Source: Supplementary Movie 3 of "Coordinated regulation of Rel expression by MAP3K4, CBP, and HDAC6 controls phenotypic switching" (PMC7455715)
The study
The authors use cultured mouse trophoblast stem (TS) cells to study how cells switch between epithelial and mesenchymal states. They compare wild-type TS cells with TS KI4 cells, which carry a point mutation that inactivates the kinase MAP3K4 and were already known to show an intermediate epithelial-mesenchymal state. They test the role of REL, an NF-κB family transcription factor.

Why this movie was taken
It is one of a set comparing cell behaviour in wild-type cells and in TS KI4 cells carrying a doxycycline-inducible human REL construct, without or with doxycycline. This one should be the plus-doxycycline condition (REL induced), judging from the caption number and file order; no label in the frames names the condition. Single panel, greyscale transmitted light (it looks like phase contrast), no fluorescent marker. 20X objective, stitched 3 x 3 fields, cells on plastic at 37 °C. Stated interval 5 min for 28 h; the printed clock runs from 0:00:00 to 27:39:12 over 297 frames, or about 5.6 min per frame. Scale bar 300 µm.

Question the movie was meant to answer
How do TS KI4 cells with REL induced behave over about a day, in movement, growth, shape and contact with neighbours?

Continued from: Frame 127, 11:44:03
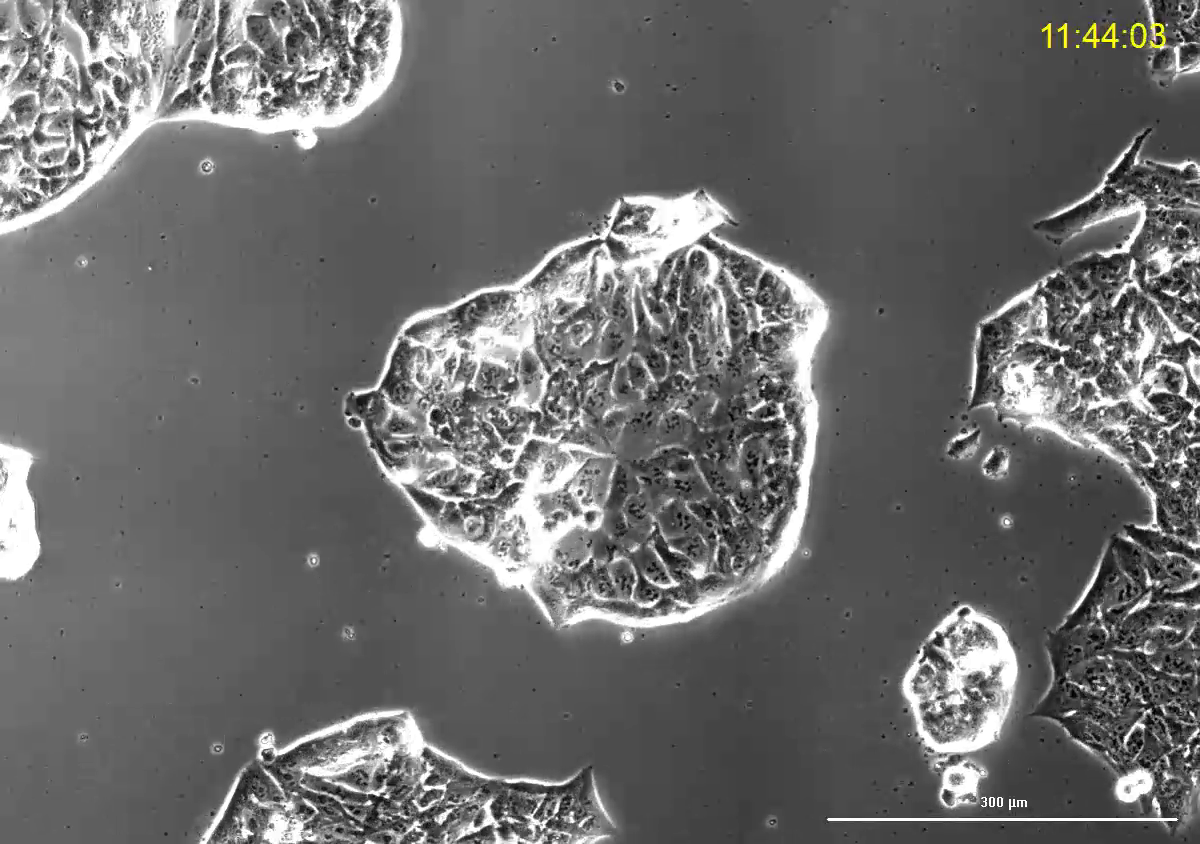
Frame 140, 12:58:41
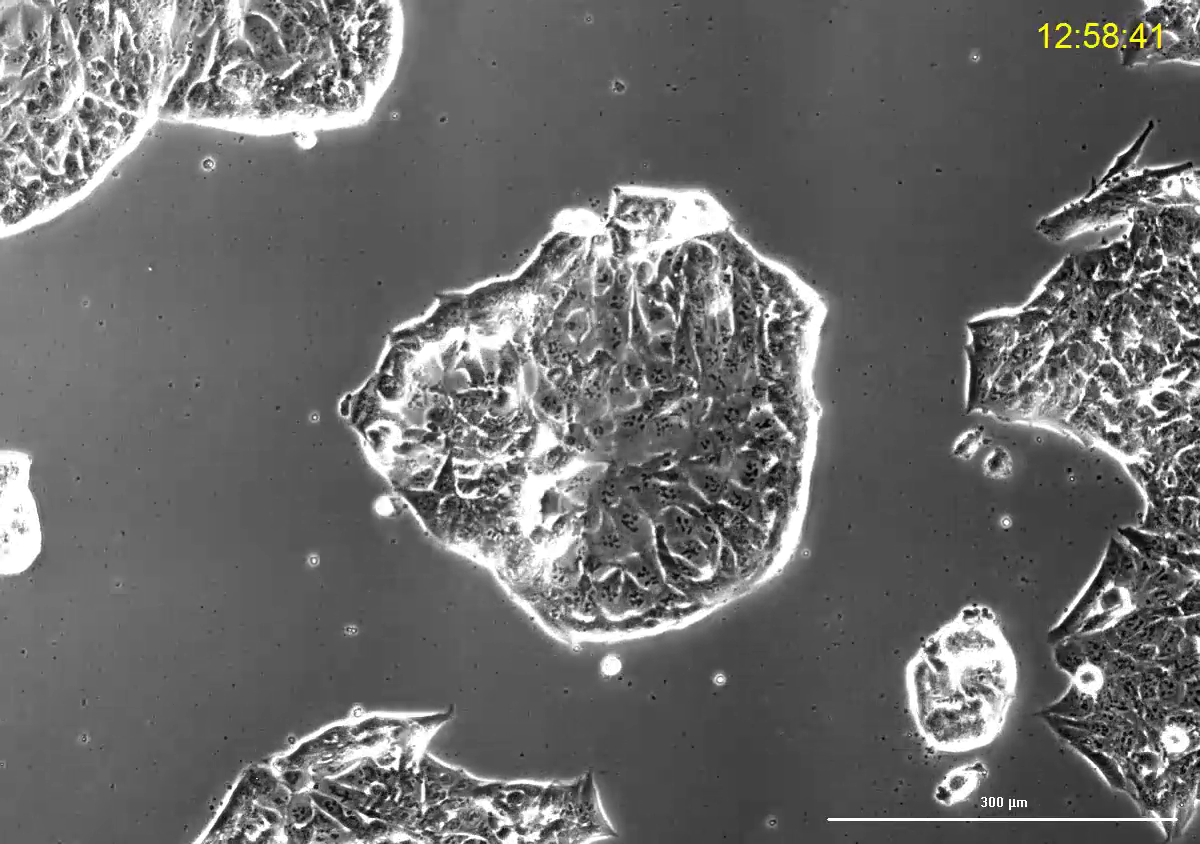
The central island reseals its free edge while it keeps expanding. The notch beside its lower-left corner fills between about 11:55 and 12:35, leaving one nearly straight border, probably as marginal cells advance between grips and tension re-spans them, and the island with its cluster gains about 7% in area. The bottom island draws a corner into a spike almost 40 µm farther out, so local pulling continues elsewhere.

Within the central island, the flat centre persists with cells still fanning toward it, while the left part stays thick and bright. Rosettes may therefore last longer than I suggested, although their cells keep re-sorting. Beside the attached cluster, a marginal cell bulges from 12:18, is bright and round by 12:47 and two-lobed at 12:58, probably dividing. The cluster loses its points and flattens further.

The lower-right island's two-lobed cell is no longer distinct, while new round cells appear within the sheet, consistent with continuing division. On the right-hand island, the former clump flattens fully. The body sliding along the central margin detaches by 12:47, so it never adhered firmly.

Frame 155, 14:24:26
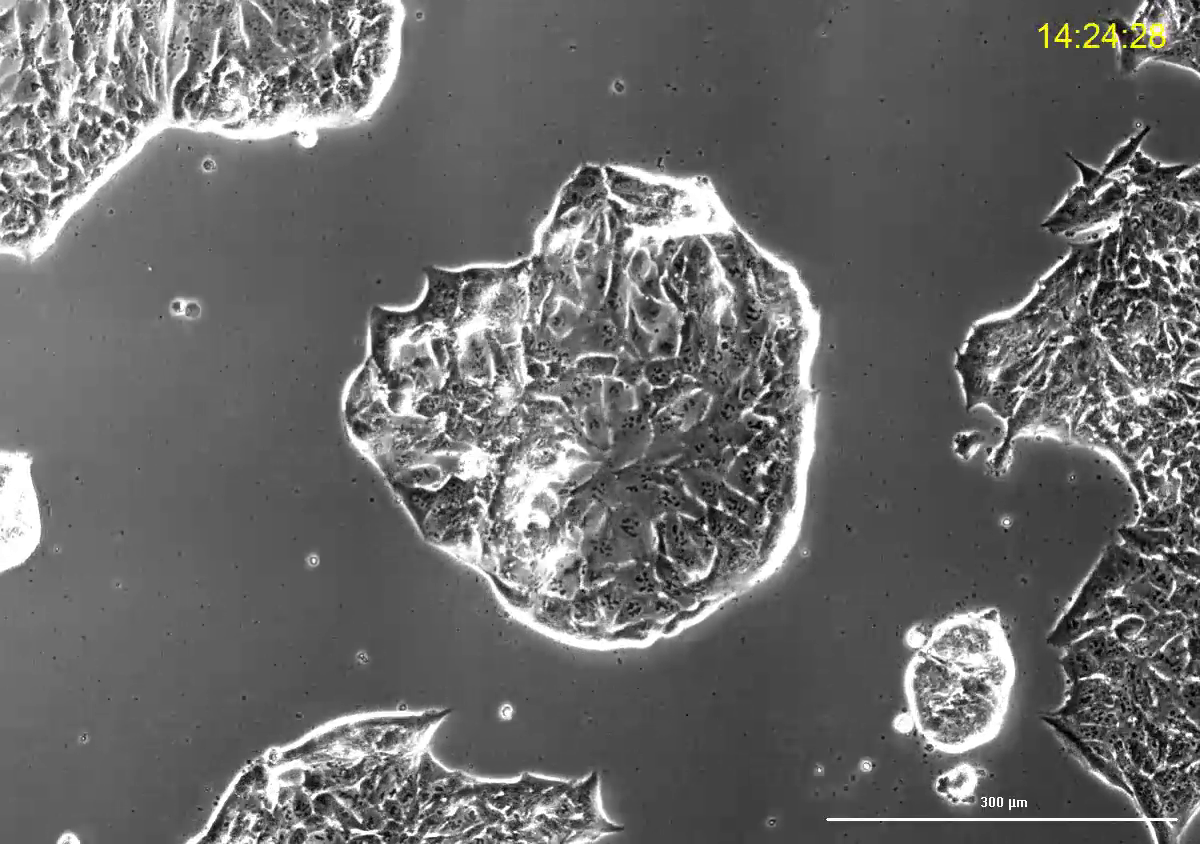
The central island spreads up beside its attached cluster. The bright marginal cell flattens by 13:15, and by 14:13 the border there has advanced about 40 µm into a dome flush with the cluster, though a bright seam still separates them and the cluster's far side remains thick. Rounding, two lobes and rapid respreading fit mitosis at the edge. Around the island, the left tip and lower-left corner become smooth arcs, while the upper-left border sharpens into points joined by concave arcs. Adhesion and edge tension are therefore probably balanced locally. The flat rosette persists inside, supporting its longer life.

Of the two separated daughters near the right-hand island, only the inner one is met by a tapering extension from its margin, from about 13:38, and by 14:24 a thin neck joins them. Separation therefore did not remove its ability to contact other cells, although a mature junction cannot be seen. The upper-right strand broadens and comes to lie against the right-hand sheet with only a slit between, so even this elongated cell is being drawn back in. The lower-right island's round cells flatten back into the sheet. Two round bodies from the central island drift to the small oval and lodge there, while the oval's own cells spread flatter.

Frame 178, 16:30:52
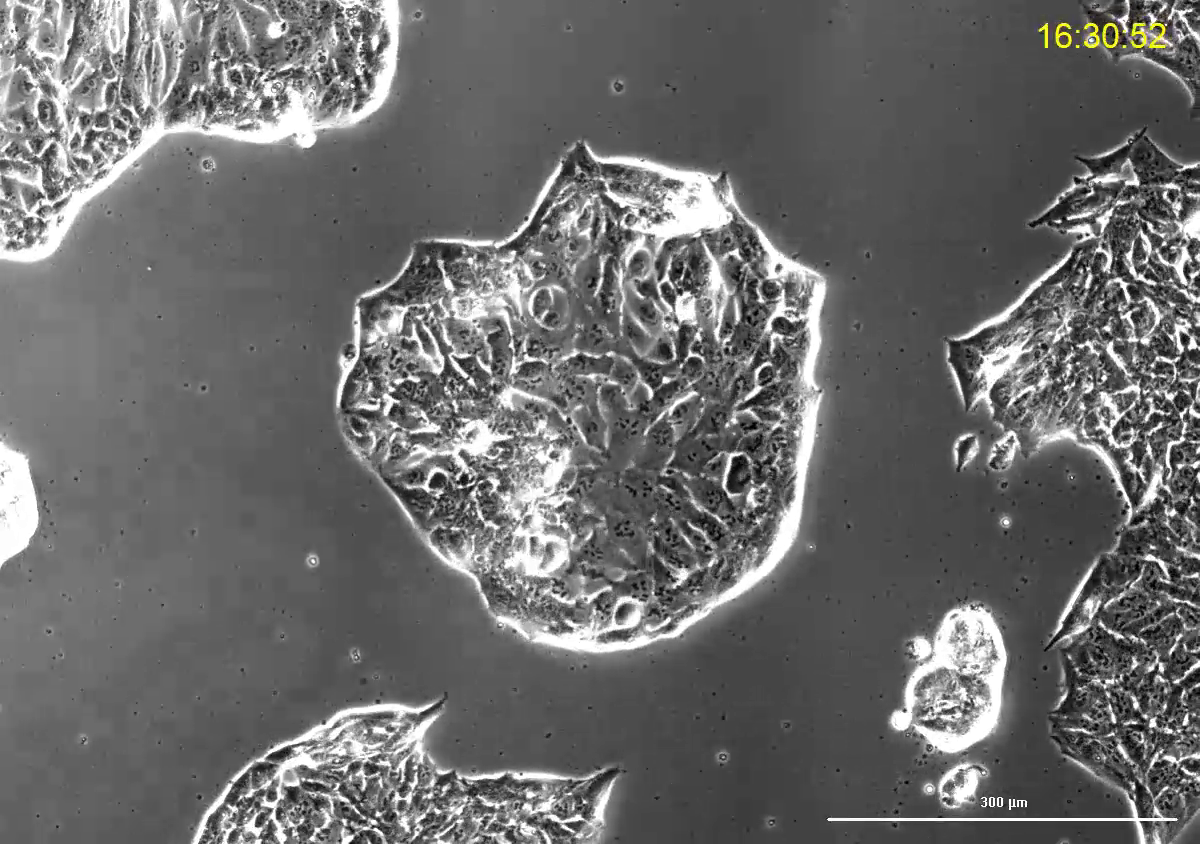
Cells divide inside the central island while it keeps spreading, with the area up about 7%. On the right a cell rounds from 15:46 into a dark, faceted profile with a bright rim and lengthens by 16:25. It is darker than bare plastic, so it is a compact cell and not a clear fluid-filled gap, and its timing fits mitosis. In the thick lower-left patch, round bodies with dark centres come and go in pairs: two rows are split by bright clefts by 16:07, which probably marks divisions among piled-up cells. Much of the patch then dims, suggesting they spread.

A different structure sits in the upper left. A round outline there, already faint at 11:44 and enclosing a nucleus, becomes sharp and gains a second, crescent-shaped compartment by about 15:04. It lasts for hours, too long for a single mitosis, so it may be a small cell held within or on a broad neighbour; fluid alone would not explain the nucleus.

Edge tension keeps redistributing: the upper-left notch fills, a new upper-right corner forms by 15:27, and the cluster's apex extends about 15 µm while its thick side resists absorption. The small oval draws in a waist between two rounded lobes, so cohesion there acts in separate groups.

The inner isolated daughter ends close to the right-hand margin without the neck, so that contact was not lasting; the outer one elongates.

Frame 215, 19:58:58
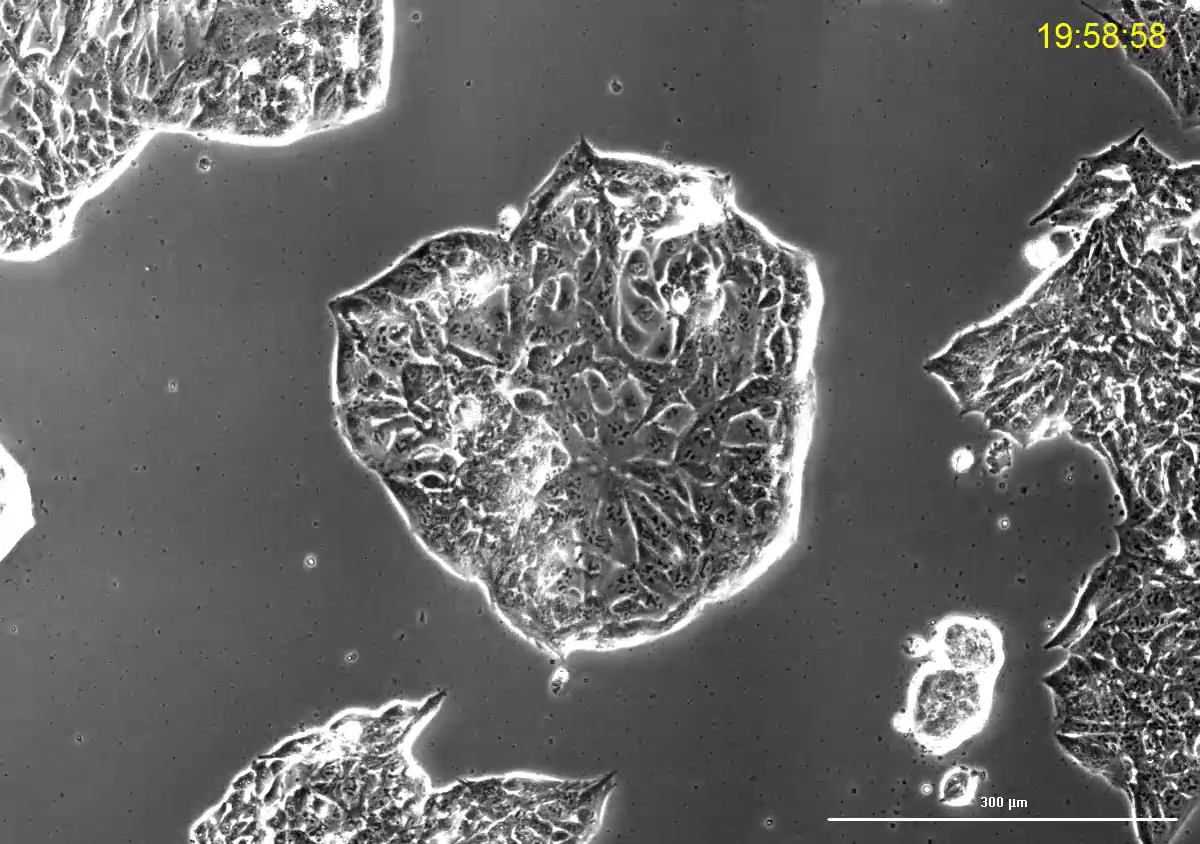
Dark profiles in the central island resolve into dividing cells. The faceted one on the right is cleft into two by 16:42 and both flatten by about 17:20. At the rosette's centre the broad cell's nucleoli give way to a dark plate at 18:12-18:23; the cell rounds, dark masses lie at opposite sides at 18:57, and two daughters part by 19:08, then flatten beside the focus on which neighbours converge at 19:58. Cells can thus round, divide and respread in about an hour without breaking the sheet. The long-lived upper-left outline fades by about 17:27, and the thick patch loses its round bodies.

Outward growth stops: the island gains only about 3% by 17:40 and its area is then constant. Its margin still moves, with two upper-left corners merging into one sharp tip about 20 µm farther out. The right-hand island's leading corner also gains nearly 20 µm, while the attached cluster stays thick. A loose clump slides off the cluster and on to the right-hand island, while one round body stops in the notch beside the cluster and stays.

The outer isolated daughter rounds by 19:24, about 11.5 h after its birth, and remains round, possibly for another division, although detachment or death would look similar.

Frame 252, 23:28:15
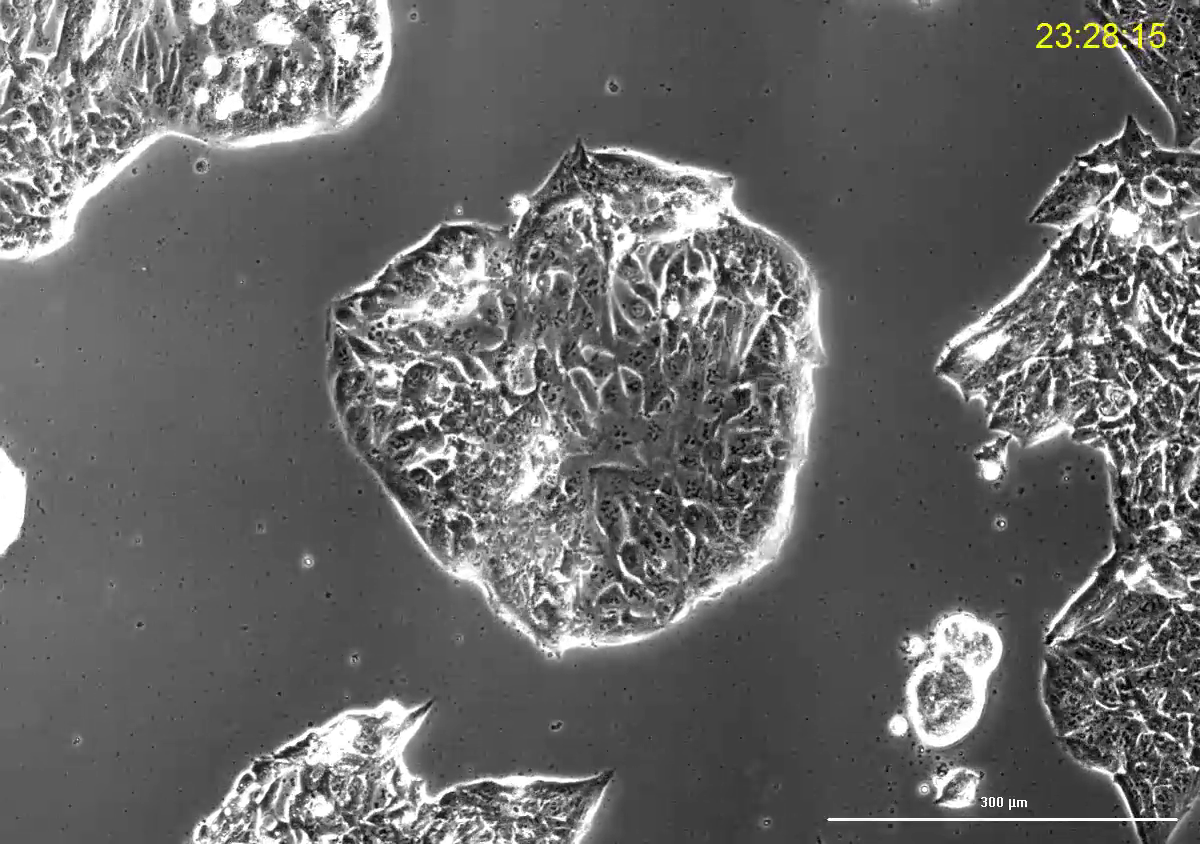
The islands hold together while adhesion and contraction keep trading places along their edges, and the central island no longer enlarges. The right-hand island's leading corner stops advancing: a bright, thick patch builds behind it from about 21:02, and by 21:37 the tip has blunted, ending about 10 µm back. Its cells probably lost grip and bunched up under actomyosin tension. On the central island's right side, part of the thick, bright rim thins and a small point forms by 22:18, suggesting marginal cells are spreading and gripping there.

Inside that island, the narrow focus widens again into a flat area with many visible nuclei, and the radial rows below it become less ordered, so closure was temporary.

The loose clump at the right-hand island's edge moves into the angle beside the former strand by 21:12 and then stays on the sheet as a bright round mass, so it has lodged there, though it does not flatten.

The outer isolated daughter stays round for about four hours with no visible cleavage, making the division I suggested unlikely; detachment or death fits better. By 22:18 it rests against its flattened sister. In the upper-left island, bright round bodies multiply and several persist for hours, too long for ordinary mitosis; dying cells, piled cells or vacuoles remain possible.

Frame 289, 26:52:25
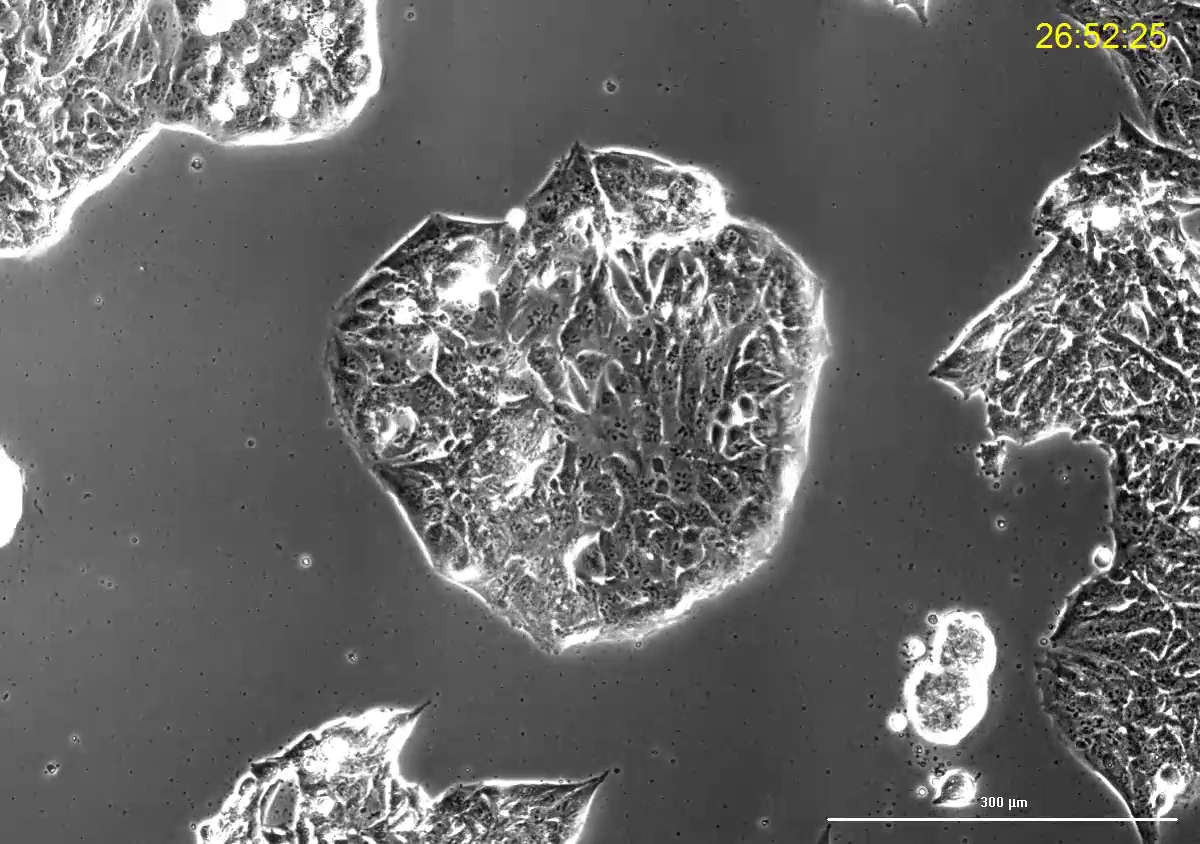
Division continues inside the central island although its outline no longer grows. Below the flat centre an oval cell at 23:39 lengthens and is cut into two bodies by 24:01, and another nearby rounds at 24:17-24:34; the radial rows there give way to small, compact cells by 25:13, probably in part their progeny. Near the right margin two neighbouring dark cells round from about 26:13 and by 26:52 appear as paired dark bodies with bright clefts, most likely cells in cytokinesis side by side. Cells above them align into long parallel rows, so motility goes mainly into rearrangement.

The attached cluster rounds up again, so its union with the island is neither steady nor irreversible. Its outer corner is drawn in by about 24:32, and by 26:52 a blunt, thick edge and a notch set it off, probably because its own contractility and internal cohesion outweigh spreading. The two stay joined.

The right-hand island's thick patch flattens and its leading corner sharpens, suggesting renewed grip after the earlier retraction. The nearby round daughter slips off its sister at about 26:24 and drifts some 115 µm, coming to rest by 26:52 where the two right-hand islands join. It therefore lost adhesion and did not divide; whether it was dying is not shown.

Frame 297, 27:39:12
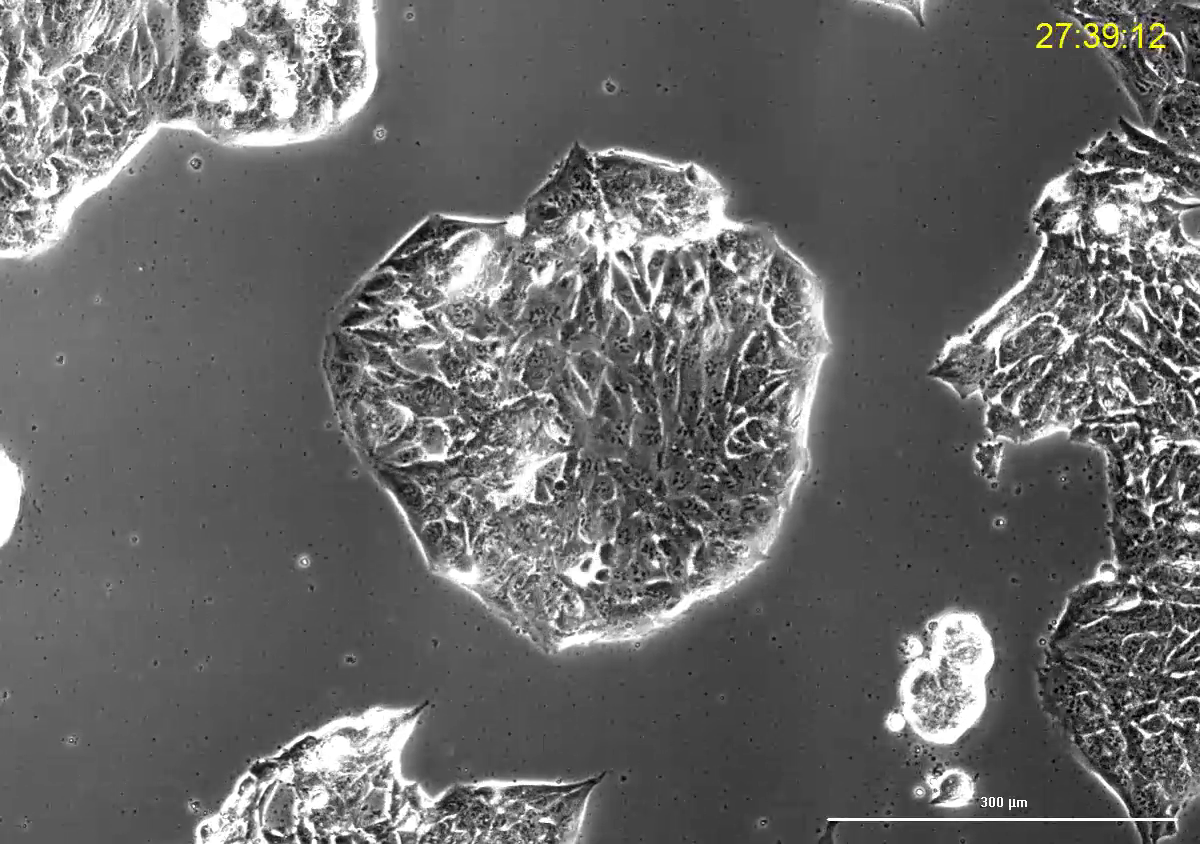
The cells dividing near the central island's right margin finish and rejoin the sheet. Their paired dark bodies are still sharp at 26:58 but flat by 27:09. A bright patch on the thick rim, present since about 26:35, then shows two dark bodies with a bright surround at 27:15 and has flattened by 27:33, probably one more cell in late division. Rounding for about 50 min followed by rapid respreading matches the divisions seen earlier, so fluid-filled gaps are the weaker explanation. The surrounding parallel rows survive, so the sheet absorbs the disturbance without tearing.

The attached cluster flattens slightly and regains a small outer point, so its rounding was again temporary. Bright round cells in the lower-right island flatten back into the sheet. The detached daughter stays round in the angle between the right-hand islands and has not spread.

At the end, the central island remains joined, with an outline unchanged since about 18 h despite continued division, so its cells are probably becoming more tightly packed. This cohesive, internally mobile behaviour fits strong epithelial adhesion, but this movie alone cannot attribute it to REL.

